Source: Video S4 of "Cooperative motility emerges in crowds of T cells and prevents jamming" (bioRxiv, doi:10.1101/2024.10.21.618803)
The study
The authors film mouse T cells migrating in narrow straight microchannels, where cells cannot overtake each other, and combine this with computer simulations to ask how crowding affects T cell movement.

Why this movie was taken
It gives examples of two-cell encounters. Primary lymph node T cells from Lifeact-GFP x nTnG mice were activated in vitro with anti-CD3/CD28, cultured with IL-2, and loaded on day 4 into fibronectin-coated PDMS channels (6 µm wide, 5 µm high) with no added chemokine. Grey shows F-actin (Lifeact-GFP; background is light, so darker appears to mean more signal); blue shows the nucleus (nuclear tdTomato). Two horizontal channels, bounded by black lines, are stacked: the top is labelled "head-head collision", the bottom "head-tail collision". In the paper, head-to-tail means a faster rear cell meets a slower front cell moving the same way. Widefield, single plane, 20x objective, one frame every 20 s; the printed clock runs from 00:00:00 to 00:05:40. Scale bar 20 µm.

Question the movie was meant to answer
How do the positions, directions and speeds of two T cells compare before and after they meet in a single-lane channel?

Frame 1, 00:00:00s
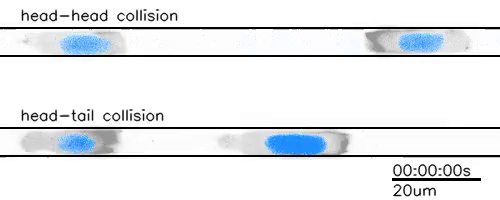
These are activated T cells migrating in amoeboid fashion. In such cells, actin polymerisation at the front and actin flowing rearward generally provide the drive, transmitted to the walls by adhesion or friction, while myosin II contracts the rear, or uropod. Each cell fills the 6 µm channel and is stretched to about 22–29 µm long, its nucleus an elongated ellipse, so neither can slip past the other. With no chemokine added, direction should come mainly from each cell's own polarity. The experiment asks what contact does to that polarity: whether a blocked cell stalls, reverses, pushes its neighbour or matches its speed.

All four cells are already polarised and not yet touching. In the head-head pair, the right-hand cell concentrates Lifeact-labelled F-actin at the end facing its partner; the left-hand cell has less F-actin, but its blunt end facing the partner and tapered opposite end suggest that the two fronts oppose each other across about 54 µm of empty channel. In the head-tail pair, both cells carry F-actin at their right-hand ends and narrow uropods behind, so the rear cell's front faces its neighbour's tail, about 22 µm away. Headings are inferred from polarity; speeds need later frames.

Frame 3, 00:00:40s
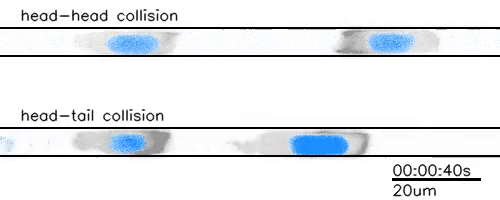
All four cells are crawling steadily in the directions their polarity predicted, which confirms the headings inferred earlier and gives pre-contact speeds. In the head-head pair, nuclear displacement gives about 16 µm/min for the left cell and 10 µm/min for the right, and the gap shrinks to about 35 µm. The faster cell has the weaker Lifeact signal, so F-actin brightness does not predict speed here; reporter expression may also differ between cells.

In the head-tail pair, the rear cell advances at about 17 µm/min behind a persistent F-actin-rich front, roughly twice the 8 µm/min of its neighbour, narrowing the gap to about 14 µm. The slower cell's uropod has thinned and advanced less than its nucleus, so its rear is probably retracting slowly or held by residual adhesion. With no contact yet, these differences are probably intrinsic to each cell. A small nuclear-positive body without a visible Lifeact-positive cell around it also appears behind the rear cell; it may be a fragment, or another cell only partly in view.

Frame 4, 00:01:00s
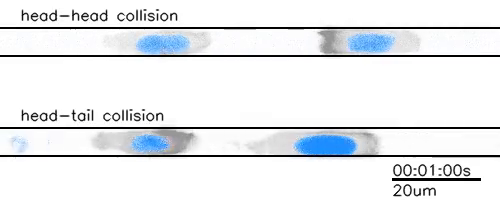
Both pairs are still closing without contact. In the head-head pair, nuclear displacement has risen to about 20 µm/min in the left cell and 14 µm/min in the right, leaving about 24 µm between fronts. The right cell's F-actin has condensed into a dense band at its leading end, probably reflecting intense polymerisation there. Neither cell slows, so there is no sign that they sense each other across the gap.

In the head-tail pair, the rear cell still makes about 15 µm/min while its neighbour's nucleus manages only about 5 µm/min. The slower cell's tail catches up, advancing roughly 3 µm and leaving faint Lifeact-positive traces behind. That supports residual adhesion, probably released by myosin-driven uropod contraction. The main cell bodies are now about 11 µm apart. The small trailing nuclear body, now fully in view, still has no visible Lifeact-positive body, so a fragment is more likely than a third T cell of this kind.

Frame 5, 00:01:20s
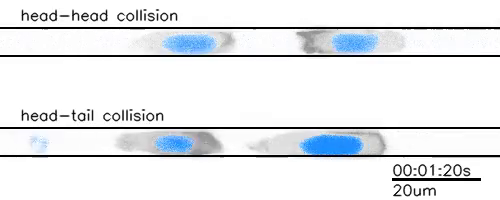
Both pairs are still closing without contact, and the fast cells have not slowed appreciably. In the head-head pair, the nuclei move at about 18 µm/min (left) and 11 µm/min (right), leaving about 14 µm between fronts. The right cell's compact F-actin band has opened into uneven, wall-hugging protrusions, while F-actin is now clearer at the left cell's front. These changes probably reflect ordinary front remodelling rather than a response to the partner.

In the head-tail pair, the rear cell keeps about 16 µm/min as its foremost protrusion switches from one channel wall to the other, so actin growth shifts within the front without altering polarity. Its neighbour's nucleus still makes only about 4 µm/min, and the gap to its tail is about 5 µm. The faint material behind that tail has disappeared and a small F-actin-positive knob remains, so the earlier "traces" were probably retracting uropod rather than shed material.

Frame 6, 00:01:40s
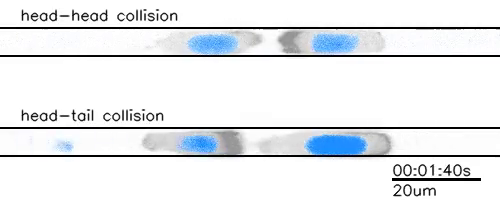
Both pairs are now on the verge of contact, and neither fast cell brakes as it approaches. In the head-head pair, the nuclei move at about 16 µm/min (left) and 13 µm/min (right), leaving roughly 3.5 µm between the fronts. The right cell's wall-hugging protrusions have merged into a dense F-actin front spanning the channel, while the left cell leads with a narrow protrusion along one wall. Both still drive forward, which argues against sensing at a distance.

In the head-tail pair, the rear cell holds about 16 µm/min as its F-actin fills into a blunt band across the channel. Its neighbour's nucleus makes only about 3 µm/min, but its tail advances about 3 µm and the uropod knob is drawn in, probably by myosin-driven retraction. About 3.5 µm separates them. The small trailing nuclear body keeps pace with the rear cell, so it may be tethered to it or carried in its wake.

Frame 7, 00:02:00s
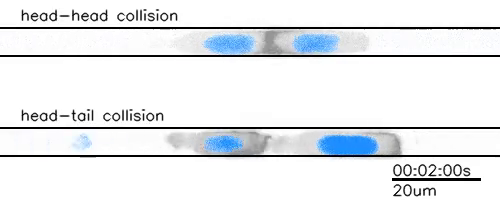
Both pairs have now made contact. The head-head cells have met front to front, their F-actin merging into one dense band across the channel in which the cell boundary cannot be resolved. The left cell slows from about 16 to 11 µm/min, while the right holds about 13 µm/min. The left nucleus keeps advancing though its front barely moves, shortening the space ahead of it. The front is therefore probably blocked while the rear still pushes forward. Both cells stay polarised toward the contact, so neither has reversed.

In the head-tail pair, the rear cell reaches its neighbour's tail without slowing, at about 17 µm/min. Its blunt F-actin front has thinned, with a small protrusion along one wall touching that tail. The front cell's nucleus speeds up from about 3 to 8 µm/min and its leading edge advances too. A push or contact signal is possible, but it moved this fast before contact, so natural fluctuation or tail release could explain it. The small nuclear body now lags slightly, weakening the tether idea.

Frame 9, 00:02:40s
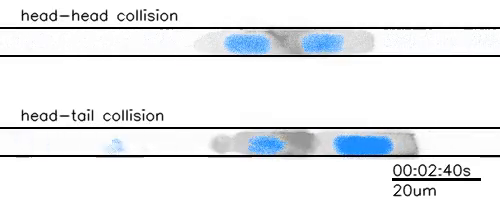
The head-head cells are now in an unequal contest that the left cell is slowly winning. Its nucleus still advances, at about 6 µm/min, while the right cell's nucleus stalls and then moves backward about 1.5 µm. The right cell's former tail shifts the same way and becomes blunt. This could be passive pushing or the start of repolarisation, but no clear new F-actin front marks that end. The contact band is now oblique, and the nuclei draw about 2.5 µm closer, so the pair is also being compressed. The left cell's tail retracts faster than its nucleus moves, consistent with continued rear contraction.

In the head-tail pair, the rear cell stays fast, at about 15 µm/min, with dense F-actin filling its front. Its neighbour manages only about 5 µm/min while its tail is displaced about 10 µm forward, shortening it from roughly 30 to 23 µm. Pushing, tail retraction or both could do this, but speeds are not yet matched. The neighbour's earlier jump to 8 µm/min has not persisted, which weakens the case for a contact-triggered acceleration.

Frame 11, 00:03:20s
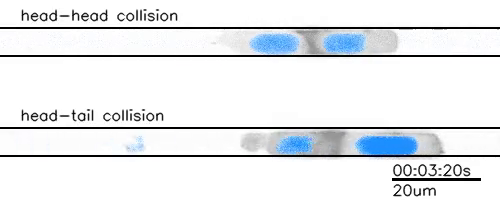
Both pairs now move as near-trains, with contact largely coupling the partners' speeds. In the head-head pair, the left cell is gaining ground: its nucleus picks up from about 6 to 9 µm/min, and the right nucleus, stalled before, is driven backward at about 7 µm/min with its former tail. Retreat is faster in the first half, and as it slows the nuclei draw about 1 µm closer, so the left cell probably still pushes against resistance. F-actin stays concentrated in the oblique contact band. The right cell's blunt far end, which now leads the movement, has become denser in Lifeact throughout but forms no distinct rim or front, so passive displacement and early repolarisation both remain possible.

In the head-tail pair, the rear nucleus slows from about 15 to 10 µm/min while its neighbour's rises from 5 to 8, and that cell's leading edge advances too. The front cell shortens only slightly further, so its slack is probably taken up and force now moves the whole cell. This renews the case for contact-driven acceleration, by pushing or signalling, that the last note considered weakened.

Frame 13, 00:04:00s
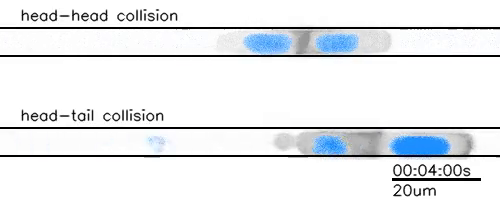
The head-head contest has turned: the cell that was gaining ground stalls, and then the whole pair shifts back toward it. Both nuclei barely move for about 20 s, then travel together at about 5 µm/min in the right cell's original direction. F-actin stays dense at the contact, and the right cell's far end stays blunt but loses about a quarter of the Lifeact signal it carried while it led the retreat. That earlier retreat was therefore probably passive displacement, or a repolarisation that never became established. The left cell's nucleus approaches its own blunted tail, so its rear is being compressed and still shows no new F-actin front.

The head-tail pair has become a true train and speeds up as a unit: both nuclei move at about 9 µm/min, then about 14. The front cell now exceeds any speed it showed before contact, which favours contact-driven acceleration, although single T cells in this study also speed up and slow down on their own. F-actin densifies at its leading edge, so it probably contributes its own protrusion as well as being pushed.

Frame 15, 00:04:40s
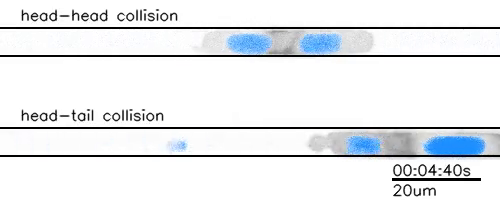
The head-head pair is still being driven back toward the left cell, and the reversal is gaining speed. Both nuclei move at about 5–6 µm/min, then 6–7, in the right cell's original direction. The right cell's tail follows its nucleus, so that cell is advancing normally again. The contact F-actin loosens from a compact band into a broader, fainter zone, and the nuclei separate slightly, so the opposing fronts are probably pressing less hard. The left cell's rear now bears a thin protrusion along one wall. It could be an early attempt to repolarise, but without F-actin enrichment there it may only be cytoplasm squeezed backward.

The head-tail train stays locked: both nuclei make about 11 µm/min, then 12, at nearly constant spacing. This common speed lies between the partners' pre-contact speeds and is slightly below the recent burst. The rear cell keeps its knob-like uropod, consistent with unchanged polarity, and the front cell's leading edge leaves view.

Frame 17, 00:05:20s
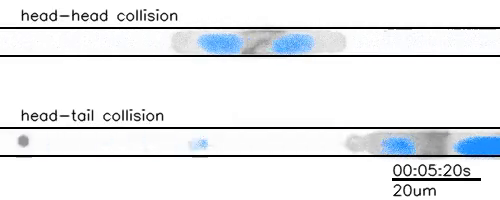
The right cell's original direction now dominates the head-head pair. Both nuclei move that way at a steady 9–10 µm/min, faster than the earlier 6–7 and close to the right cell's pre-contact 9–14. The cells keep nearly constant spacing, and F-actin is redistributed into an oblique band at the contact. That weakens the earlier idea that the opposing fronts press less hard. The left cell's former tail rounds up, absorbs its thin wall protrusion and advances slightly more than its nucleus. Lifeact there has risen by about a quarter and is now slightly denser at the edge than just behind it. The thin protrusion was therefore probably uropod remnant or displaced cytoplasm, but the left cell may be starting to build a front at its old rear. The enrichment is still weak, so yielding to the push remains a good explanation.

The head-tail train stays coupled but slows: the rear nucleus falls from about 13 to 10 µm/min, and its neighbour's trailing nuclear edge from 12 to 8. Their separation closes by about 1 µm, consistent with continued pushing. The small nuclear body falls farther behind, further weakening the tether idea. A round, Lifeact-dense body about 3 µm across, with no nuclear signal, enters the channel behind it; it may be a cell fragment.

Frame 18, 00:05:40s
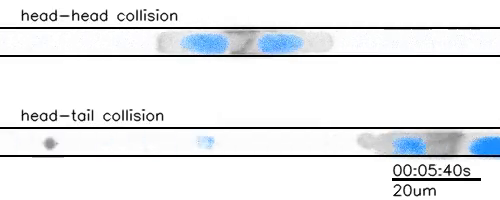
The left head-head cell is probably beginning to repolarise in the direction it is being carried. A thin F-actin-rich rim now spans its far end, about 30% denser than the cytoplasm behind it and about as dense as this cell's own front before contact, while the right cell's trailing end stays F-actin-poor. The pair still travels in the right cell's original direction, the nuclei at about 10 µm/min (left) and 9 (right), with the leading end moving slightly faster than the trailing one. The oblique F-actin band persists at the contact and the space between the nuclei hardly changes, so the cells remain coupled. The rim appears well after the reversal, so the right cell's push probably came first, with the left cell now perhaps adding its own protrusion. One frame cannot show whether the rim will last.

In the head-tail train, the rear nucleus slows to about 7 µm/min while its neighbour's trailing nuclear edge makes about 11. Their spacing reopens by about 1 µm as the rear cell's F-actin front slants. The front cell therefore probably supplies some of its own drive. The round Lifeact-dense body behind them moves at about 18 µm/min while the small nuclear body makes only about 5, so a common fluid flow would not easily carry both. Overall, contact reversed the left head-head cell's direction of travel, and the tail pair's pre-contact averages of about 16 versus 5 µm/min gave way to similar, though fluctuating, intermediate speeds.

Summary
These activated T cells crawl by their own front–rear polarity: F-actin builds at the leading end and the uropod is drawn in behind. Each cell fills the channel, so contact forces the partners to share one direction.

Until about 1:40 neither pair touches and no fast cell brakes. The head-head cells approach at about 17 and 12 µm/min. They meet at about 2:00, and F-actin becomes concentrated at the contact. The left cell first drives the right one backward until about 3:20. The pair then stalls, reverses by 4:00 and travels in the right cell's original direction until 5:40, finally at about 9–10 µm/min. F-actin gradually rises at the left cell's former rear, forming a rim by 5:40, so this cell is probably starting to repolarise.

In the head-tail pair, the rear cell (about 16 µm/min) catches a slower neighbour (about 5 µm/min on average, 3–4 just before contact) at about 2:00. The neighbour is first shortened, with its tail displaced forward. From about 3:20 both travel as a train, mostly at 8–14 µm/min. Pushing probably contributes, but contact signalling and spontaneous speed changes cannot be excluded.

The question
The movie answers this clearly for these two encounters, but only partly in general, with one example of each. Order is preserved in both, and partners remain adjacent after contact.

Head-head: opposing cells (0:00–1:40) end up moving in one direction (4:00–5:40), averaging about 8 µm/min over that period. The left cell's travel is reversed and the right cell's direction prevails, after a transient retreat (2:20–3:20).

Head-tail: direction is unchanged. Unequal speeds (0:00–1:40) become similar, about 11 µm/min on average (4:00–5:40), so the rear cell slows and the front cell accelerates. The front cell partly leaves view, so its final speed rests on its trailing nuclear edge.

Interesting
1. The eventual head-head winner is the slower cell, with the stronger initial F-actin front. Resistance to pushing may depend more on traction or front stability than on free speed. Confidence is low: there is one pair, reporter levels may differ, and a single T cell in a companion movie also stops and reverses without a collision. Many collisions scored against pre-contact speed and expression-normalised F-actin, with traction measurements, would test this.

2. The left cell travels uropod-first for about a minute before F-actin becomes noticeably enriched at that end; Lifeact there roughly doubles between 4:00 and 5:40. Passive pushing may therefore come first and repolarisation follow. In confined tumour cells reversing under fluid force, actin polymerisation at the new front is needed for reversal (PMC11495937), so the order here would be worth testing. Confidence is moderate, since the signal is weak and the rim is clear only at the end. Imaging myosin or uropod markers, and following cells after separation, would distinguish pushing from repolarisation.

3. A small nuclear body without a visible Lifeact-positive cell follows the rear head-tail cell, at about 13 µm/min and later about 7. Channel-filling cells might act like pistons and draw fluid along. Confidence is low: a round Lifeact-dense body that enters behind it near 5:00 moves at about 18 µm/min, so one shared flow would not easily carry both, and the nuclear body could be an unlabelled cell or debris. Tracer beads and a membrane dye would test this.

